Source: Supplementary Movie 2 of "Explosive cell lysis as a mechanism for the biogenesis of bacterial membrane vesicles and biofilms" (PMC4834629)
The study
The authors film live P. aeruginosa biofilms with phase-contrast, fluorescence and super-resolution microscopy, asking where the DNA, cytosolic proteins and membrane vesicles found outside the cells come from. These are interstitial biofilms: the bacteria spread as a thin layer between a gellan-gum nutrient slab and a coverslip, and the cells actively migrate.

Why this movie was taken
Most cells in these biofilms are rods, but the authors also see some they call round cells, and they follow individual ones over time. The strain is PAK, with no added antibiotic or other drug mentioned. The membrane stain FM1-43FX (green) in the medium outlines the cells. Single panel, widefield fluorescence (DeltaVision OMX, conventional mode). The round cell followed is at upper right in the first frame. The clock shows minutes:seconds, 00:00 to 05:42, about 2 s per frame judging by the frame count. Capture was paused for refocusing at 3:44, so a small jump there is technical. Scale bar 5 µm.

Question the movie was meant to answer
What happens to the round cell over these minutes, in outline and position, and how does this relate to what the neighbouring cells do?

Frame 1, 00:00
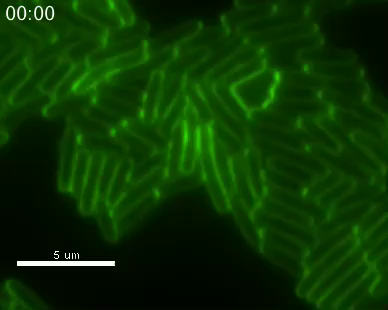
This is a one-cell-thick raft of living *P. aeruginosa*, squeezed between gellan gum and glass. Each rod keeps its shape because a peptidoglycan wall, lying between inner and outer membranes, resists turgor. In such biofilms cells typically move by type IV pili, which extend, grip and retract, and side-by-side contact aligns them into rafts. FM1-43FX inserts into exposed lipid, so it outlines envelopes and brightens where membranes abut or accumulate. Most cells here are intact rods packed in parallel groups whose orientations change from patch to patch, with bright puncta at many poles and junctions that could be membrane contacts or vesicles.

One cell has lost the rod form. It is about 2.5 µm across, roughly three rod widths, and its outline is stained more strongly than most neighbours'. Such a shape suggests that its wall no longer constrains it, probably through peptidoglycan breakdown, though a still frame cannot show the cause. Rather than a sphere, it is an angular polygon with flat sides and corners set against adjacent rods, as expected if a soft envelope is moulded by stiff neighbours. The continuous outline suggests the cell has not burst. The movie will test whether it stays whole, and whether it moves itself or is pushed by migrating rods.

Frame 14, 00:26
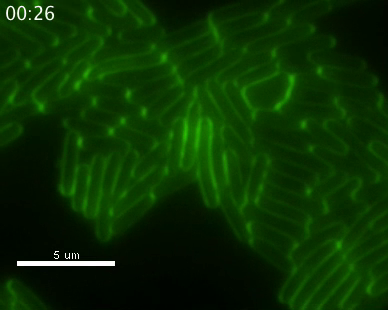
The round cell stays whole but is soft enough to be remoulded as the raft moves around it. Over 26 s its centre shifts about 0.65 µm toward the raft's outer edge, and the rods along its inner flank move the same way, though somewhat less. That shared movement suggests it is largely carried by neighbours rather than crawling, with the rest coming from its outer side bulging out; its own pili cannot be ruled out.

That outer side, initially uneven, is indented from about 00:08, most deeply near 00:15, then bows out again by 00:20 and is a smooth curve at 00:26. Rods lie roughly end-on to it, so their poles probably pressed in and then shifted. The reversal within a few seconds fits an envelope that yields to local force, as expected with a weakened wall. Its opposite corner stays sharp, wedged among aligned rods.

Rods elsewhere slide in different directions, with some at the raft's lower margin advancing nearly 1 µm into open space, probably by pilus pulling. The faint lower border of the round cell shows no sign of rupture.

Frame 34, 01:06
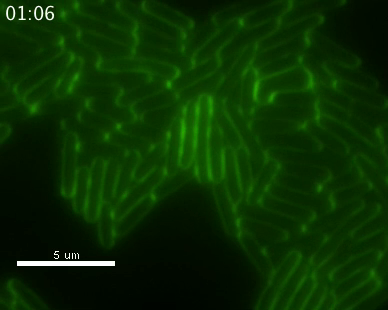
Two groups of rods seem to be reshaping the round cell, and it yields without bursting. From about 00:32 its outer side dents again where rods lie end-on. Unlike the earlier dent, this one persists, deepening into a notch by 00:52. Then, between 00:54 and 00:56, rods beside it jump to new positions and the notch opens in that single step into a broad bay, which lasts to 01:06. The soft cell is now bent into an L: one arm about a rod wide spreads outward along the rods above, while a short stub stays beside its inner flank.

The cell's centre moves about another 0.85 µm, mainly toward the raft's edge, and about 0.35 µm of this comes in the same jump, which suits passive moulding and transport. Its projected area stays within about a tenth, so contents are probably being redistributed rather than lost. Peptidoglycan-walled rods slide past while keeping their form, including central ones that retreat from the raft margin by more than 1 µm. FM1-43FX stays strongest at the inner flank, the stub and the arm tip, perhaps where membranes abut or fold.

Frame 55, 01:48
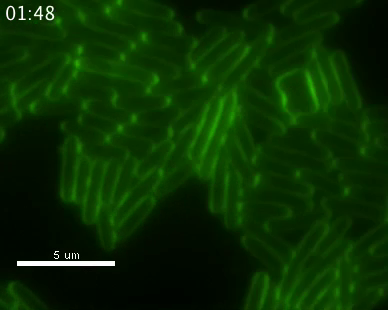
The round cell undoes its L-shaped bend and is pressed into a new form, so even the deeper bay was a reversible deformation, not lasting damage. The inner stub is gone by 01:08, a single step after 01:06, leaving by 01:10 a trapezoid about 3.1 µm long. It changes little until about 01:28, when it tilts and shortens; by 01:34 it is a compact pentagon, and it keeps a pointed lower end to 01:46. Its quick recovery probably reflects envelope tension and internal pressure pushing back as neighbours ease off.

Meanwhile the rods outside it turn from oblique to steep, closely packed alignment, and the facing side of the round cell becomes a straight wall along them. FM1-43FX is brightest there, probably because membranes abut. The cell's centre shifts about 1 µm, more than half of it at 01:06–01:10 as the stub is drawn into the arm.

At 01:48 it is a near-square about 2.5 by 1.8 µm, but this last change was not watched. In that one step rods across the raft take new places and the view sharpens, so the record probably skips some time. Projected area is similar on both sides and the outline stays traceable, so nothing suggests rupture.

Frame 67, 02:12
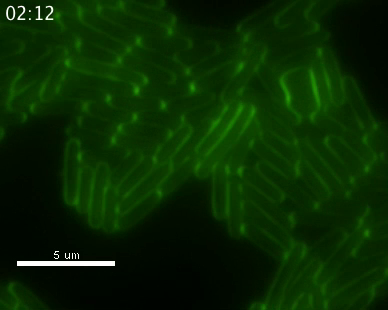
The round cell pushes a neck into the space beside its lower end, probably because rods there are rearranging and briefly give it room. Its lower border is closed from 01:48 to 01:54, with a stained spur at the inner corner. By 01:56, within one step, it has been replaced by two converging membranes that end in bright spots about 0.9 µm apart. The cell then holds this vase shape to 02:12 while the mouth narrows to about 0.65 µm. Rods beyond the neck swing into oblique, parallel alignment over the same seconds, which fits moulding by neighbours.

No membrane can be traced across the mouth at 01:56, but by 02:08–02:12 a faint FM1-43FX band spans it, brighter than both the cell's interior and the dark space beyond. The neck is therefore probably closed by membrane. Together with a body that keeps its area and sheds no stained fragments, this argues against bursting.

The cell moves little, although the outermost rod slides more than 1 µm along the raft edge and the central packet tilts. The cell therefore seems to be carried only when the rods directly touching it move; its straight, bright contact wall with the adjacent rods persists.

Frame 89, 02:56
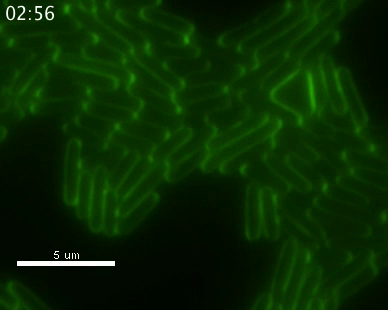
The round cell takes back its neck and is remoulded into a triangle, so the neck was another reversible deformation rather than a rupture. The mouth narrows until, by 02:28, the two sides meet at one stained point, briefly leaving the cell about 3 µm long. By 02:34 it is a barrel closed below, with a small spur where rods meet it. By 02:42 the inner wall has bulged into one corner pointing toward the raft interior, and it holds this form to 02:56.

Nearby rods probably set the new facets. The upper side runs parallel to oblique rods beside it, the outer wall stays straight and strongly FM1-43FX-stained against steep rods, and the central packet swings to a shallower angle, bringing its poles close to the lower side. The projected area stays near 3.4–3.5 µm², so the compact triangle holds as much as the vase did, although the outer part of its lower border is again hard to trace.

The cell's centre ends only about 0.3 µm from where it was at 02:12, although rods at the lower margin rearrange by over 1 µm and a gap opens beside the central packet.

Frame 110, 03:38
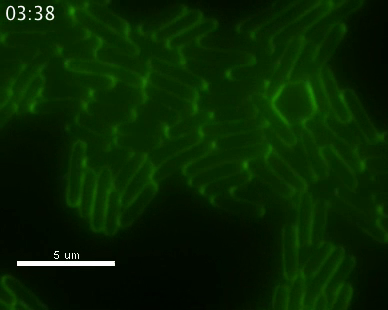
The round cell changes from a triangle to a compact, nearly equal-sided polygon, and its complete FM1-43FX outline is strong evidence that it is still intact. The lower border, faint at 02:56, now closes, and the cell covers about the same area, so neither the earlier neck nor the apparent gap reflected lost contents.

The triangle largely persists to 03:10. From 03:16 the inner lower side steepens where central rods end against it. Around 03:32 a rod comes to lie obliquely along that side, which straightens, while the upper side briefly kinks inward. By 03:38 rods above have turned steep, and their ends face a new flat top. Each facet thus follows a change in contact, as expected if walled rods mould a soft envelope.

The cell moves only about 0.4 µm, although the outermost rod slides about 1 µm and splays away, and margin rods swing more than 2 µm to join the lower column. This weakens any case for active crawling, since brisk traffic nearby reshapes the cell without carrying it.

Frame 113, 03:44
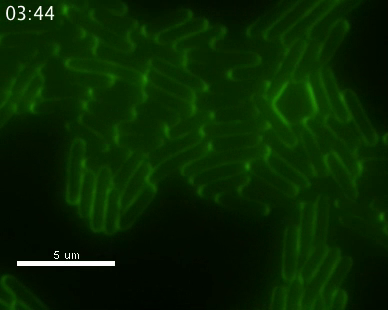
The round cell holds its five-sided form and its place in the raft, so its shape is stable for these six seconds while the rods touching it stay put. Its bright inner sides and outer wall keep the same angles and its centre moves less than 0.1 µm, which fits a soft envelope that changes only when its contacts change. FM1-43FX remains faint along the short lowest side, much as at 03:38. With the body unshrunken and no scattered membrane, it does not suggest rupture.

Walled rods farther away keep moving a little. The lower column, whose tip met an oblique rod at 03:38, now stands apart across a small gap, and rods just beyond the cell's lower end shift their poles. Pili probably drive these shifts. They leave the round cell in place, again arguing for passive transport, although a few seconds is a weak test.

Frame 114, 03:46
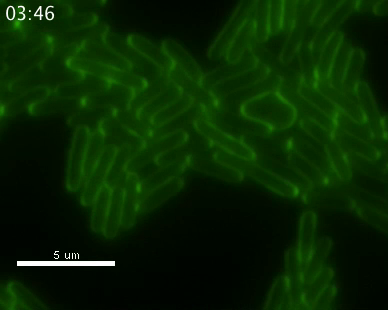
The round cell comes through the refocusing gap intact, still soft in behaviour and remoulded by a new set of neighbours. It is now a rounded lens about 2.7 by 1.8 µm, and its centre lies roughly 1.3 µm away, mostly further into the raft. Identity across the gap is inferred, but it is the only such cell nearby and its projected area is similar, about 3.4 against 3.5 µm². FM1-43FX traces an almost complete outline, so it has probably neither burst nor lost much of its contents.

Rods across the whole raft have also changed places and angles, far too much for 2 s at their earlier pace, so the clock probably omits the pause and no speed can be read here. Oblique rods now separate the cell from the outer edge, replacing its steep contact wall. Its displacement therefore fits carriage during raft rearrangement, though the path was not seen.

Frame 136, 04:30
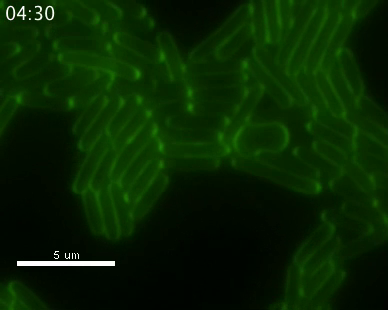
The round cell is dented, springs out where neighbours release it, then is flattened again without bursting, which fits an elastic envelope whose facets are imposed by contact. From 03:48 its lower inner side folds in beside a stained corner; the dent eases near 03:56 and is deep again from 04:00 to 04:08. A rod end probably presses there. By 04:10, one step later, the dent is gone as the central rods below turn crosswise, and by 04:16 the cell is a rounded body about 2.5 by 1.9 µm. An apparently rod-free gap has opened along its outer side, which bows smoothly into it. The inner side brightens against the crosswise rods' ends, and a small tip remains at the upper junction with rods.

Between 04:24 and 04:30 the margin rod below swings shallower, another rod lies against the inner shoulder, and the cell becomes a capsule about 2.7 by 1.7 µm. Its projected area is similar, so its contents are probably retained. That poles can fold it inward suggests its internal pressure is well below a walled rod's turgor.

The cell also drifts about 1.5 µm toward the raft's lower margin, fastest at 04:08–04:16. It probably follows space those rods vacate, though its own pili cannot be excluded.

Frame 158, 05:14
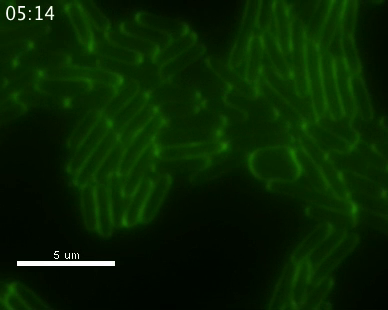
The round cell is squeezed, dented and released again without bursting, as it moves from its inner neighbours onto its outer ones. By 04:34 the margin rod below has slid outward by more than 1 µm. Between 04:36 and 04:42 the cell itself shifts about 0.5 µm outward, leaving a gap between it and the central packet's ends and closing the gap on its other side. FM1-43FX brightens where it meets the oblique rods there, probably from abutting membranes.

The capsule becomes a teardrop by 04:52, then a heart shape at 05:00, dented low on its inner side. The inner pole of the margin rod touches the cell at that spot, so it probably makes the dent. By 05:06 the dent is gone, so it too was elastic, and by 05:14 the cell is a rounded box about 2.6 by 1.8 µm. Its similar projected area again suggests retained contents; the faint upper border at 05:06 is traced again at 05:14.

The cell drifts about 1.5 µm in all, its second fast stretch being about 0.6 µm, mainly toward the lower margin, after 05:06. Steep, parallel rods advance from above over the same interval, so they probably help push it, though its own pili remain untested.

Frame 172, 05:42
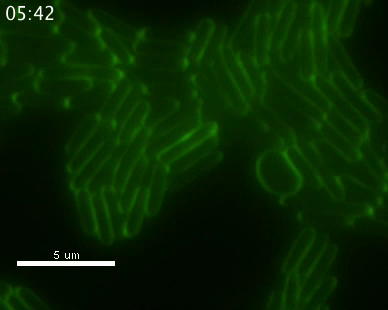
The round cell trades its box shape for a smooth D as its inner side comes to face open space, which fits an envelope that bows wherever neighbours let go. By 05:28 the box has become an oval about 2.6 by 2.0 µm. By 05:42 it is about 2.6 by 1.8 µm, its long axis turned parallel to the oblique rods on its outer side, with projected area unchanged at about 3.6 µm². It is therefore not yet a circle: the side against those rods is flat and FM1-43FX-bright, probably from abutting membranes, while the free inner side curves smoothly. Its lower side still touches the inner pole of the crosswise margin rod. Meanwhile the central pair of rods pivots away, mostly by 05:32, widening the gap.

The cell's centre shifts only about 0.5 µm, nearly all before 05:28, while many rods move farther, so carriage by contact still fits better than crawling.

Over the whole movie, the cell bends, dents and recovers without visible bursting. Other work shows that *P. aeruginosa* cells become round and lyse explosively when the phage-related endolysin Lys degrades peptidoglycan (PMC8131026); this one may be at an earlier stage, but the movie does not show its fate.

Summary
A thin raft of *P. aeruginosa* rods, probably pulled by type IV pili, keeps changing its packing around one soft cell. Peptidoglycan keeps the rods' form while they slide and pivot. The round cell does not hold a form of its own, so its wall is probably degraded, although the wall was not imaged. FM1-43FX outlines an angular polygon at 00:00. The cell is dented, then bent into an L at 00:56, straightens by 01:10, is a near-square at 01:48, extends a neck from 01:56 to 02:24, becomes a triangle by 02:42 and a compact polygon at 03:38. Cell and raft jump across the refocusing pause (03:44–03:46), and the raft jumps less strongly at 01:46–01:48, so the paths there are unknown and more time may have passed than the clock shows. The cell is then dented, springs out to a rounded body by 04:16, is flattened by 04:30, dented near 05:00, and ends as a smooth D at 05:42. Its projected area stays between about 2.9 and 3.7 µm² and its outline mostly traceable, which argues against bursting, though contents were not labelled.

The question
The movie answers clearly for outline: the cell is repeatedly, reversibly deformed as its contacts change, some dents coming or going within 2 s. Flat sides lie against rods at 01:48, 03:38 and 05:42, and free sides bow smoothly at 04:16 and 05:42. Rods keep their form in the same crowd, so the softness belongs to this cell.

It answers partly for position. The cell ends about 4.5 µm from its start, mostly toward the raft's lower margin, with a jump of roughly 1.3 µm across the pause. It often shifts with touching rods (00:26, 05:14) and stays put when only distant ones move (03:44), so it is probably carried. Its own pili were not tested. The movie shows neither how it became round nor its fate.

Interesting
The round cell covers about 3.6 µm² at 05:42, roughly twice a typical rod here (about 1.6 µm²). It could be swollen, flattened, or derived from an elongated or undivided cell. The area difference is fairly certain, the cause is not. Three-dimensional imaging with a DNA stain, started before rounding, would separate these.

The cell lasts at least 5:42 under repeated squeezing. In another movie of the same study a rod rounds up in about 6 s and shatters about 10 s later, while in a third a round cell excludes a DNA dye for almost 5 min, so lifetimes vary widely. Neighbours and gel may delay lysis, wall damage may have stopped short, or the outer membrane may carry the load, as proposed for drug-induced wall-less cells of other Gram-negative bacteria (PMC8853513). Persistence is clear, the explanations are guesses. A cytosolic reporter and an extracellular DNA dye, with and without confinement and in endolysin mutants, would test them.

The tip of the packet at the raft's far lower corner stays in place throughout, although after the pause its rods fan out and new oblique rods pack behind it; rods near the round cell change partners far more. Local adhesion or matrix, or lower pilus activity, could anchor it. The contrast is moderately certain. Tracking rods in pilus and exopolysaccharide mutants, with matrix staining, could tell which.

